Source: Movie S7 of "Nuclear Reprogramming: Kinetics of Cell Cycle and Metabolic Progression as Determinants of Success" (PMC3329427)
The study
The authors clone mouse embryos by transferring cumulus cell nuclei into oocytes (nuclear transfer, NT), time their early cleavages, and compare development, gene expression and metabolism with embryos fertilised by sperm injection. Cloned embryos were sorted as fast or slow by when they divided to the three-cell stage (scored at 35 to 41 h after activation), and embryonic stem cell (ESC) lines were derived from their blastocysts.

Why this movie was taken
It is part of the test of what these ESC lines can become in vitro. The cells come from slow NT embryos; companion movies show lines from fast NT and fertilised embryos. For mesoderm differentiation, embryoid bodies were made in hanging drops (500 ESCs each, 3 days), then plated on gelatine in serum-containing medium without leukaemia inhibitory factor. Single panel, apparently transmitted light in colour, with no fluorescent marker visible and no labels. 485 frames; frame interval, culture day at filming and scale are not given.

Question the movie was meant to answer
Does anything in this differentiated culture move or change over time, and if so where and in what pattern?

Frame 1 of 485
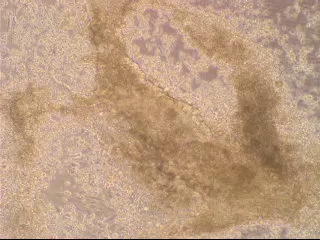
These ESCs, derived from a slow-cleaving cloned embryo, have left pluripotency and built a layered outgrowth. Without leukaemia inhibitory factor, the signalling that sustains self-renewal falls away, and cell contacts inside the embryoid body favour differentiation into mixed lineages. After plating, cells attach to gelatine and spread outward. Here the tissue has piled into thick, branching ridges, which absorb and scatter more light, joined by a thinner, granular carpet of crowded cells. Patches between cells appear thinly covered or bare, and elongated cells, possibly fibroblast-like or stromal, border one of them. A sharp edge runs along the central ridge, probably where the thick tissue folds or ends.

In other mouse ESC cultures, serum-driven mesoderm often yields cardiomyocytes. Their pacemaker-like cells depolarise spontaneously, calcium enters and is released from internal stores, sarcomeres shorten, and gap junctions carry the excitation to neighbours, so a patch beats as a unit while passive tissue is tugged along.

The movie tests whether a cloned genome can support such function, through any rhythmic, localised motion. One still frame shows neither contraction nor cell identity: without a marker, the ridges could be cardiac, another lineage or simply dense mixed tissue, and their thickness alone does not mark them as muscle.

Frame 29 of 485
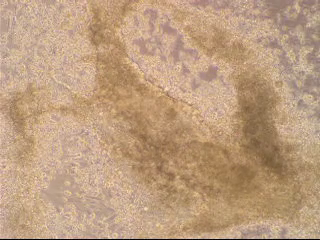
The central ridge contracts once and then rests, so this culture already contains tissue that shortens as a unit. From frame 3 the two ends of the ridge are drawn toward each other: the end where the slender side strand attaches moves inward, and the lower end with its paired dark spots and thin seam moves to meet it. The pull peaks near frame 5, when the ridge is about 6% shorter between these ends, and is released by about frame 8. A bright body in the adjoining carpet is towed toward the ridge and springs back with it. From then to frame 29 the tissue stays in its resting shape.

The bare patches and the carpet around them do not move, so this is active tissue pulling locally rather than the stage shifting. The lower end of the neighbouring ridge is dragged a little toward the shortening ridge and returns more slowly, as passive, attached tissue would.

A fast pull, elastic recoil and long rest are what cardiomyocytes linked by gap junctions would produce. One contraction cannot show whether it is paced, and no marker identifies the cells.

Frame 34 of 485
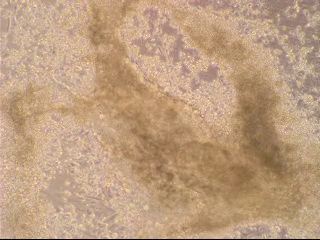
The central ridge contracts again, so the shortening recurs. Motion begins at frame 30, the two ends are closest at frame 32, and by frame 34 the side-strand end has already recovered more than half of its travel. The bright body in the adjoining carpet is drawn in and is most of the way back. The ridge shortens by about 6%, as before, along the same line, so the same tissue probably drives both events.

This contraction starts 27 frames after the first. Spontaneous repetition without any visible trigger fits pacemaker-like cells that drift back to threshold after each beat, although two beats do not establish a rhythm.

The microscope is refocused during the same frames: the carpet beyond the folded margin sharpens while the ridge softens. This accounts for much of the fading of the margin's upper line, so that fading should not be read as a sign of contraction. The directed inward pull and recoil cannot come from focus, because the bare patches keep their positions. The neighbouring ridge's lower end is still partly displaced toward the contracting ridge, having been towed with it.

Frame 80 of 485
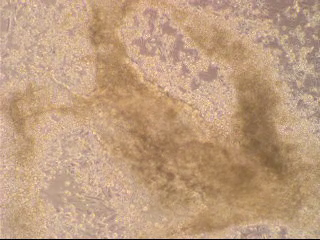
The central ridge finishes its second beat and delivers a third, while a refocus reveals how thick it is. Recoil is essentially complete by about frame 37. After rest, the side-strand end and the lower end move together again from frame 55, are closest near frame 57 and are back by about frame 60. The start comes 25 frames after the last, close to the previous gap of 27, so a spontaneous pacemaker becomes more likely.

Focus changes during that beat and returns near frame 70. Between these times the carpet, including the elongated cells beside the bare patch, blurs while the ridge's texture and margin stay comparatively clear. The ridge therefore stands at a different height from the spread cells, probably above them, as expected if embryoid body tissue stays piled up while its edge cells flatten on gelatine.

The two changes can be told apart. Refocusing affects distant regions together and lasts more than ten frames; the contraction is a brief, directed pull confined to the central ridge and the tissue attached to it. The ridge is again at rest at frame 80.

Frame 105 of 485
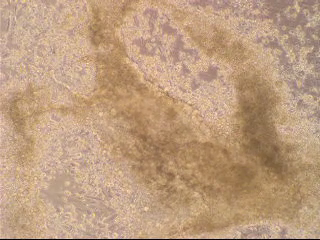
The central ridge beats a fourth time and then rests through a long diastole. The beat starts at frame 81, is strongest near frame 83 and has largely been released by frame 86. The dark texture along the flank gathers into a diagonal streak as the side-strand end is pulled inward, and the bright body in the carpet beside the lower flank is drawn toward the ridge. A bright point on the ridge's lower border moves with the lower end, while the dense spot near the folded margin moves much less. By the later part of the interval all have returned to their resting places, where they remain at frame 105.

The gap from the previous start is 26 frames, after 27 and 25. Such even spacing suggests one dominant pacemaker driving the ridge, with gap junctions probably spreading its excitation.

The small movement of the spot beside the margin suggests that the ridge shortens toward a relatively still central zone, so that its two ends travel furthest. The bare patches do not move. The neighbouring ridge is tugged only at its lower end.

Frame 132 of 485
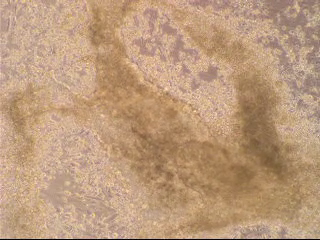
The central ridge completes a fifth beat, rests and begins a sixth at the current frame. The fifth starts at frame 106, is strongest at about frame 108 and has relaxed by frame 112, with the flank's dark streak drawn up and the bright body in the adjoining carpet pulled in and released. The tissue then lies still until frame 132. There the streak gathers again, the body has already covered most of its inward travel, and the slender side strand is being stretched as its ridge end is pulled away from its anchored far end.

The bare patches do not move, which excludes stage drift. The neighbouring ridge's upper part also stays put, while its lower end starts to be towed.

The starts are 25 and then 26 frames apart, so the spacing remains even. Regular, brief shortening with elastic recoil and long rest is characteristic of spontaneously paced cardiac tissue, in which calcium rises to activate sarcomeres and is then removed. The authors describe companion cultures in this series as beating cardiomyocytes; in this unlabelled one the identity is inferred from the motion.

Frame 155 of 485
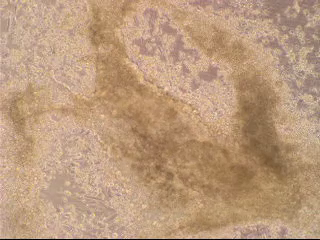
The central ridge finishes the beat under way at frame 132, rests and shortens again at frame 155. The pull is strongest at about frame 134 and nearly released by frame 137. The dark streak along the flank then loosens, and the bright body in the adjoining carpet lies at its resting place. At frame 155 the body is once more well toward the ridge and the side-strand end has travelled about half its full distance, so this is a beat caught in its rising phase.

The interval is 23 frames, slightly shorter than the preceding ones, and nothing moves between the two beats, so the ridge is contracting once per cycle without hidden extra twitches. Spontaneous depolarisation and calcium entry in cardiomyocytes could drive each shortening, with calcium removal allowing recoil and diastolic rest.

The ridge returns to the same resting pattern each time, which favours elastic recoil of tissue anchored at its edges over cell migration. The bare patches hold position, while the lower end of the neighbouring ridge is drawn along slightly.

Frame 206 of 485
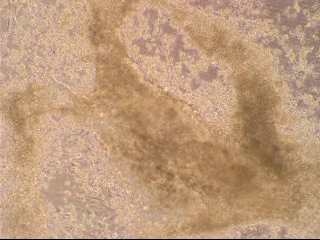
The central ridge completes the beat of frame 155, goes through another full cycle and has just begun the next. After frame 155 the tissue relaxes within about five frames and rests. The following beat starts at frame 178, is at its peak by frames 180 to 181, when the flank's streak is tight and the bright body in the adjoining carpet is drawn toward the ridge, and is almost fully released by frame 184. At frame 206 the ends start to move inward again and the body has made about a quarter of its travel, so this is the earliest rise of a beat.

The starts are 23 and then 28 frames apart. Every beat in between is accounted for, so the pacemaker varies modestly from cycle to cycle instead of keeping strict time, as a drifting membrane potential would allow.

The travel of the ridge ends changes little between beats. Each excitation therefore seems to recruit nearly the same muscle. The lower end of the neighbouring ridge is towed with every beat and settles later than the contracting tissue, whereas the bare patches stay still.

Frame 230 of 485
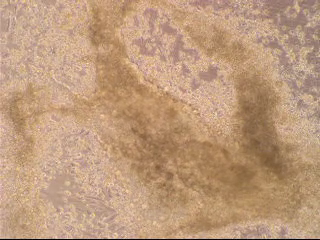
The central ridge completes the beat that began at frame 206, rests and contracts again at frame 230. Shortening is strongest around frames 208 to 209. At frame 210 it is already relaxing, though the flank's dark streak is still gathered, and by frame 212 the ends have returned. From frames 214 to 229 the ridge keeps one stable, relaxed pattern. At frame 230 the streak re-forms and the bright body in the adjoining carpet has covered most of its way toward the ridge while losing contrast, so it is displaced as well as blurred.

The twitch occupies about six frames and the rest roughly three times as long, as expected if calcium is cleared quickly and a pacemaker drifts slowly back to threshold. The gap of 24 frames lies within the range of the earlier ones.

The directed movement of attached tissue, with the bare patches fixed, rules out periodic video refresh as the cause. The lower end of the neighbouring ridge is drawn a short way toward the contracting ridge, so some of the pull reaches it through the tissue bridge between them.

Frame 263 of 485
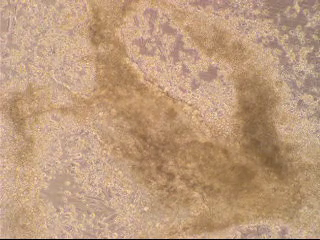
The central ridge relaxes from the frame 230 beat and then makes its longest pause so far. Shortening peaks at frame 232, and by frame 236 the bright body in the adjoining carpet and the ridge ends are back, with the flank's dark streak loosening slightly later. From there to frame 263 the ridge stays at its resting length in every frame.

Earlier beats followed one another after 23 to 28 frames, so another was due by about frame 258. By frame 263 the tissue has gone 33 frames since the last start without even a weak twitch. The delay therefore lies in triggering, not in a contraction too small to notice: the pacemaker has probably taken longer to reach threshold, or its impulse has failed to excite the ridge.

Modest variation in beat interval is known in other stem-cell-derived cardiomyocyte cultures (PMC6773847). The folded margin is crisp at rest. The lower end of the neighbouring ridge, towed by the beat, recovers a few frames after the ridge itself, and the bare patches have not moved.

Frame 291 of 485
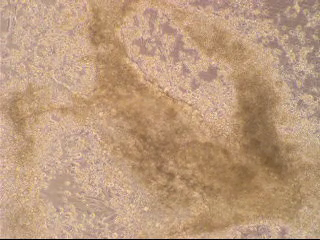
The central ridge resumes beating, ending the pause, and then rests. Motion starts at frame 264, shortening is greatest at about frames 266 to 267, and at frame 268 the tissue is already halfway through its recoil. The bright body in the adjoining carpet is still displaced then, and by frame 272 it is back at its resting place, where it stays through frame 291. The dense spot near the folded margin moves much less than the ridge ends, and the cells beside the bare patch do not move.

This beat starts 34 frames after that of frame 230, with no contraction between them. The delay is well short of two ordinary intervals, so a pacemaker that fired late explains it better than one regular impulse being dropped.

The delayed beat shortens the ridge by the same 6 to 7% as earlier ones. The longer rest neither strengthened nor weakened it, which suggests that calcium release and the amount of muscle recruited were already fully recovered at the usual pace. The cardiac identity of the muscle remains inferred.

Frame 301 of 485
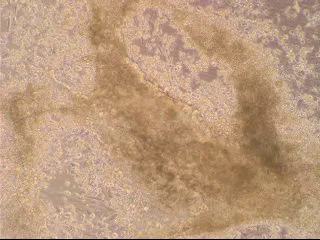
The central ridge beats once more after a 28-frame interval, near the ordinary range. The beat starts at frame 292 and is strongest around frames 294 to 295. At frame 293 the flank's dark streak has gathered and the bright body in the adjoining carpet has already reached nearly its full displacement toward the ridge. At frame 296 the tissue is about halfway back, and by frame 298 it is at rest.

Shortening takes two to three frames and most of the recoil about three more, consistent with a quick calcium rise and fall in cardiomyocytes. The body near the lower flank leads the side-strand end slightly, so the lower part of the ridge may be activated first, with excitation or pull reaching the other end a fraction of a frame later.

At frame 301 texture changes across the whole culture at once, but no landmark is displaced, so this is a video refresh and not another contraction. The neighbouring ridge's lower end is pulled with the beat and lags in its return.

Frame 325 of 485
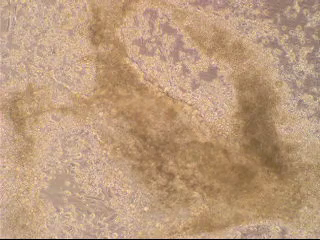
The central ridge stays relaxed throughout this interval, in a second long pause. The ridge ends, the paired dark spots and the bright body in the adjoining carpet remain at their resting places in every frame. The flank's dark texture is somewhat clearer at frame 325 than at frame 301, but nothing attached to it is pulled along, so this is not shortening.

On the usual spacing of 23 to 28 frames, a beat was due by about frame 320. By frame 325 it is 33 frames since the last one began, much as before the late beat at frame 264. No weak or local contraction appears instead, so the whole ridge is waiting for a trigger. The likeliest explanation is again slow diastolic drift in the pacemaker cells, though failure of an impulse to spread into the ridge cannot be excluded without electrical recording.

The neighbouring ridge also rests. Its lower end moved only when the central ridge contracted, so it gives no sign of a rhythm of its own.

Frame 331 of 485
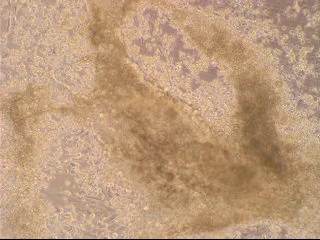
The central ridge fires again, and this interval follows almost the whole twitch. The first pull is at frame 326, most of the shortening is reached by frame 327, the side-strand end is furthest in at frames 328 to 329, and by frame 331 about four-fifths of its travel has been recovered. The bright body in the adjoining carpet peaks one to two frames earlier, near 327, and begins to return while the side-strand end is still at its limit. The lower part of the ridge therefore seems to shorten and relax slightly ahead of the other end.

The remaining displacement at frame 331, the partly gathered streak and the fainter folded margin suggest relaxation is not quite over, perhaps while calcium is still being cleared. The bare patches do not move, and the lower end of the neighbouring ridge is still drawn aside because it recoils later.

The beat starts 34 frames after the previous one, with complete rest between, so the pacemaker has again fired late. The twitch itself is of ordinary strength. Cardiac identity remains inferred.

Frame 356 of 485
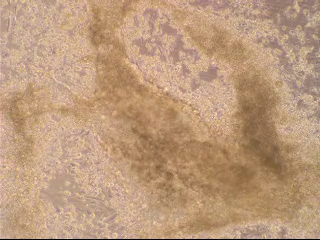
The central ridge completes its recoil, rests and contracts again, with the beat near its peak at frame 356. The small displacement left at frame 331 disappears within a few frames. From about frame 335 to frame 354 the flank's streak, the paired dark spots below it and the bright body in the adjoining carpet keep their resting places. Motion starts at frame 355. At frame 356 the paired spots have shifted toward the middle of the ridge, and the body is dimmer but still present, displaced toward the ridge by most of its usual travel.

The interval is 29 frames, shorter than the preceding 34 but a little longer than most early in the movie. The pacemaker has recovered much of its earlier rate. The shortening after the late beat is no weaker, so only the timing seems to vary.

The lower end of the neighbouring ridge is tugged along while the bare patches hold position. Quick shortening followed by a diastole several times longer again fits rapid calcium removal, though nothing here reports calcium or confirms cardiac identity.

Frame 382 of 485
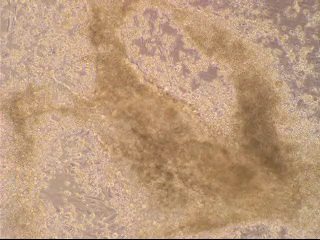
The central ridge recoils from the frame 356 beat, rests and contracts again at frame 382. Shortening peaks at frames 357 to 358. By frame 360 the paired dark spots and the bright body in the adjoining carpet are nearly back, and the flank's streak loosens a little later. The tissue then rests until frame 381. At frame 382 the streak tightens, the spots shift toward the middle of the ridge and the body has covered about three-quarters of its travel toward it. The lower seam and folded margin lose definition as the tissue moves.

The gap from the previous start is 27 frames, so the pacemaker is close to its usual pace again. Returning to the same resting pattern fits elastic recoil of anchored tissue.

The pull does not stop at the ridge's edge. The lower end of the neighbouring ridge begins to move toward it, although its upper part and the bare patches do not. Because this end is stretched when the central ridge shortens, it is more likely passive tissue being towed than muscle beating by itself. Cardiac identity is still inferred.

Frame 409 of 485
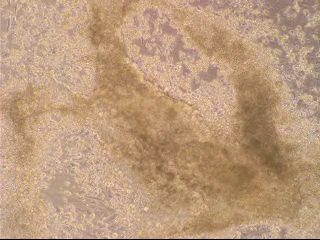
The central ridge completes the frame 382 beat and then rests to the end of the interval. Shortening is greatest at frame 384. By frame 387 the bright body in the adjoining carpet has slipped back to its usual place and brightened, and the paired dark spots have returned with it. The folded margin regains its crisp line, and the streak, spots and body keep their positions thereafter.

The lower end of the neighbouring ridge, which was towed about a fifth as far as the central ridge's lower end, takes several frames longer to recoil. A slower return is expected of passive tissue that is stretched and viscous, without its own active cycle of calcium removal. Its upper part and the bare patches do not move.

At frame 409 ridge texture softens and the body dims, but no landmark is displaced, so the tissue is still in diastole. It is now 27 frames since the last beat began, as long as the previous interval, so another beat is due.

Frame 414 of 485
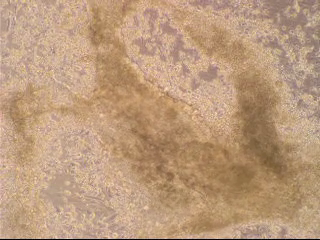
The central ridge fires on schedule, the first motion appearing at frame 410. By then the flank's dark streak has gathered and the bright body in the adjoining carpet has made most of its way toward the ridge. The body is furthest in at frame 411, whereas the side-strand end reaches its limit at frame 412. At frame 414 the body is about three-quarters of the way back, and the strand end slightly less, with the streak still partly gathered.

This order matches the beat at frame 326: the lower part of the ridge leads and the side-strand end follows within about a frame. Excitation may start nearer the lower end and spread, or slack in the tissue may delay the other end's movement.

Shortening takes two to three frames and relaxation somewhat longer, as expected of heart-like muscle. The gap of 28 frames follows 29 and 27, so the pacemaker has steadied after its late beats. The bare patches hold still, while the lower end of the neighbouring ridge is towed in and lags in its return. Cardiac identity remains inferred.

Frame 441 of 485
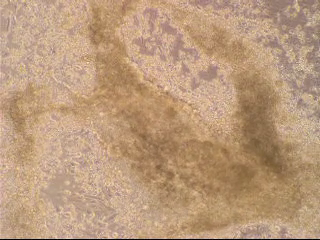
The central ridge finishes recoiling, rests through a long diastole and begins another beat at frame 441. By about frame 416 the ridge ends have returned, and the flank's dark streak settles soon after. From then to frame 440 the streak, the paired dark spots and the bright body in the adjoining carpet keep their places relative to the surrounding tissue. A small shift of the whole culture around frame 430 carries the bare patches equally, so it belongs to the stage or camera.

At frame 441 the body has made about a third of its journey toward the ridge and dims, the spots shift slightly, and the side strand begins to be drawn inward. The beat is therefore caught in its first frame.

It starts 31 frames after the last, following gaps of 29, 27 and 28. The cycle is lengthening a little within the range of variation already seen. The duration of the twitch has not changed, so the extra time is spent in diastole, as expected if the pacemaker's slow depolarisation sets the rate. Cardiac identity is still inferred.

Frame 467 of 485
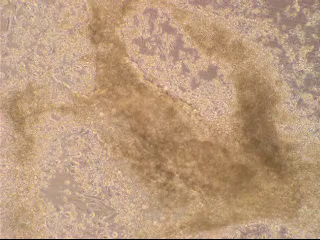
The central ridge completes the beat that started at frame 441, rests and begins another at frame 467. Shortening is strongest at frames 443 to 444. At frame 445 the bright body in the adjoining carpet is still about halfway displaced, and by frame 450 it is at its resting place. The streak and the paired dark spots then hold their positions to frame 466, so diastole again lasts much longer than the twitch. At frame 467 the body has begun to move toward the ridge and the spots shift with it, which marks the first frame of the next beat.

The gap between the starts is 26 frames, shorter than the preceding 31. The lengthening was therefore not a steady slowing but beat-to-beat variation, as when a pacemaker's approach to threshold differs slightly each time.

The bare patches do not move with the beat. The lower end of the neighbouring ridge is displaced at frame 445 and returns after the central ridge has relaxed, as in earlier beats. Cardiac identity is still inferred.

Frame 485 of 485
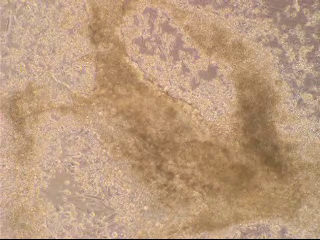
The central ridge completes the beat that began at frame 467, then rests to the end of the movie. The side-strand end is furthest in at frames 469 to 470, with the flank's dark streak drawn tight. The bright body in the adjoining carpet is already returning at frame 470 and is at its resting place by frame 476. At frame 485 the whole culture shifts slightly together, without shortening of the ridge, so this is not another beat.

Across the movie the slow-clone-derived tissue contracts 18 times, at the same site and by the same 6 to 7% of the ridge's length, and each time springs back to the same shape. Starts are 23 to 34 frames apart, with a median of 27. The neighbouring ridge is towed only at its lower end, and the bare patches stay still.

Spontaneously paced cardiomyocytes, coupled by gap junctions and cycling calcium, are the likeliest source. Cardiac markers, calcium imaging or electrical recording would be needed to confirm this, and the beat rate remains unknown without the frame interval.

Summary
The ESC-derived tissue forms thick ridges over a flatter carpet of attached cells, and the central ridge behaves as spontaneously active muscle from the start of the movie. It contracts 18 times, beginning at frames 3, 30, 55, 81, 106, 132, 155, 178, 206, 230, 264, 292, 326, 355, 382, 410, 441 and 467. In each beat the side-strand end and the lower end are drawn toward each other over two to three frames, shortening the ridge by 6 to 7%. They recoil by about the sixth or seventh frame and then rest for roughly 20. Return to the same resting pattern indicates elastic recoil, not migration. The attached carpet and the lower end of the neighbouring ridge are towed along; the bare patches do not move. Cardiomyocytes are the likeliest source: pacemaker depolarisation would raise calcium and shorten sarcomeres, gap junctions would spread excitation, and calcium removal would allow relaxation. None of these steps is visible here.

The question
Yes. The culture moves rhythmically: the central ridge shortens as a unit, with a small, slower tow of the neighbouring ridge's lower end and no detectable motion of the bare patches. Starts are 23 to 34 frames apart (median 27, variation about 12%), and every frame between beats shows rest, so no beat is missing. Refocusing during the first 70 frames, a small whole-field shift near frame 430 and occasional video refreshes are separate from the beats. The fast-NT companion movie beats about every 20 frames and the fertilised one irregularly, about every 26 to 63. These are single fields with unknown frame timing, so they do not rank the lines. Rate in real time and cardiac identity cannot be judged here.

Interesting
1. The rhythm loosens while the contraction does not. Starts average about 25 frames apart up to frame 230 and about 30 afterwards, including two 34-frame pauses (230 to 264 and 292 to 326). Those pauses contain no weak twitch, are well short of two normal cycles, and do not alter the next beat's strength. I am confident of the timing and moderately confident that a late pacemaker is the cause. Electrode recording or calcium imaging at the full frame rate would separate late firing from failed conduction.

2. The lower part of the ridge leads the side-strand end by about 0.4 frame in all 18 beats. Activation may start near the lower end, or tissue slack may delay the other end. Confidence in the order is moderate, in its cause low. High-speed voltage or calcium imaging would map the origin.

3. The neighbouring ridge, equally thick, is pulled only at its lower end, about a fifth as far as the central ridge's lower end, and takes about twice as long to recoil. It is probably passive tissue, although weak or uncoupled muscle is possible. Staining for cardiac troponin T and connexin 43, with calcium imaging across both ridges, would test this.

